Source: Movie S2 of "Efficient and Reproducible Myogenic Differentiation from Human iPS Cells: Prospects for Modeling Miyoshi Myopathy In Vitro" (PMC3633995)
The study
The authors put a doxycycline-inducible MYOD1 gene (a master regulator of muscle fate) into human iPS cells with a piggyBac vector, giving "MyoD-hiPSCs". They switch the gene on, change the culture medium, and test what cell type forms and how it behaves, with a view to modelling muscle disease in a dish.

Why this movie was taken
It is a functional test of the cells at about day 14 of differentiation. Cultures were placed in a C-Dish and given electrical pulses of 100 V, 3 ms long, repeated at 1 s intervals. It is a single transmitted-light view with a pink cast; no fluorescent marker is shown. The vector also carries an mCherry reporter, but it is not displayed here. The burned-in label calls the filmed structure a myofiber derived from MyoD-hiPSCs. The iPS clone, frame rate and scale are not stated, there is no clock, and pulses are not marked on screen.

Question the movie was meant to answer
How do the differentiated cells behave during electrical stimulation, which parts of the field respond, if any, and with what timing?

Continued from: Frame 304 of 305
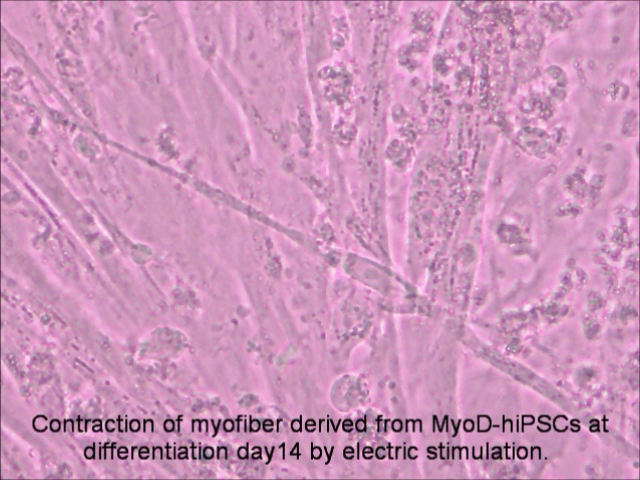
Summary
By day 14, parts of this MYOD1-induced culture have the working muscle chain: excitation, calcium release, crossbridge pulling and relaxation. Three regions differ in how they move. Granular, elongated cells crossing the long cell beside its nucleus-containing segment twitch eleven times, about every 30 frames. They slide toward the crossing while cells beyond it move back to meet them, a convergence of about 1% of length, as active shortening predicts. The long cell's arm and the flat sheet around it are drawn sideways strongly in only five of these events. The spindle cells move slightly each time and once, peaking near frame 134, about four times further, recovering by about frame 180. Cells and debris beyond the crossing stay still, so this is not dish movement.

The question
The differentiated cells respond rhythmically, and only part of the field responds. If playback is 30 frames per second, the crossing cells contract once per second, matching the pulses one to one, rising within about 0.3 s and relaxing within roughly 0.5 to 0.7 s. The arm and sheet peak about 0.13 s later and answer twitches 1, 3, 5, 7 and 10; the last is cut off. The large spindle contraction begins on the fifth twitch and outlasts the next onset. In other iPSC-derived and C2C12 myotubes, contractions follow such pulses (PMC7712960, PMC3534077). Pulses are unmarked, frame rate is inferred, images refresh only every fourth frame and no unstimulated period is shown, so pacing rests on regularity.

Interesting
1. One source follows every pulse while another mostly follows every second. It may sit near threshold or refill calcium stores slowly. Some inexcitable muscle fibres respond locally, at ends that alternate with pulse polarity (PMC4743112), but a switch from odd to even pulses argues against polarity alone. Confidence is high in the pattern, low in the cause. Stepping voltage and pulse interval with calcium imaging would separate these.

2. The spindle side contracted strongly once, with tension outlasting a pulse interval. A fibre beyond the view, recruited occasionally or firing spontaneously, probably towed these cells. Confidence is moderate. Wider imaging with pulses on and off would test it.

3. The long, slender cell looks most like muscle, yet it moves with the sheet at one part and the crossing cells at another, and shows no clear shortening. Confidence is moderate. Calcium imaging, caffeine and staining for α-actinin would show whether it lacks sarcomeres, excitation or only a favourable orientation.

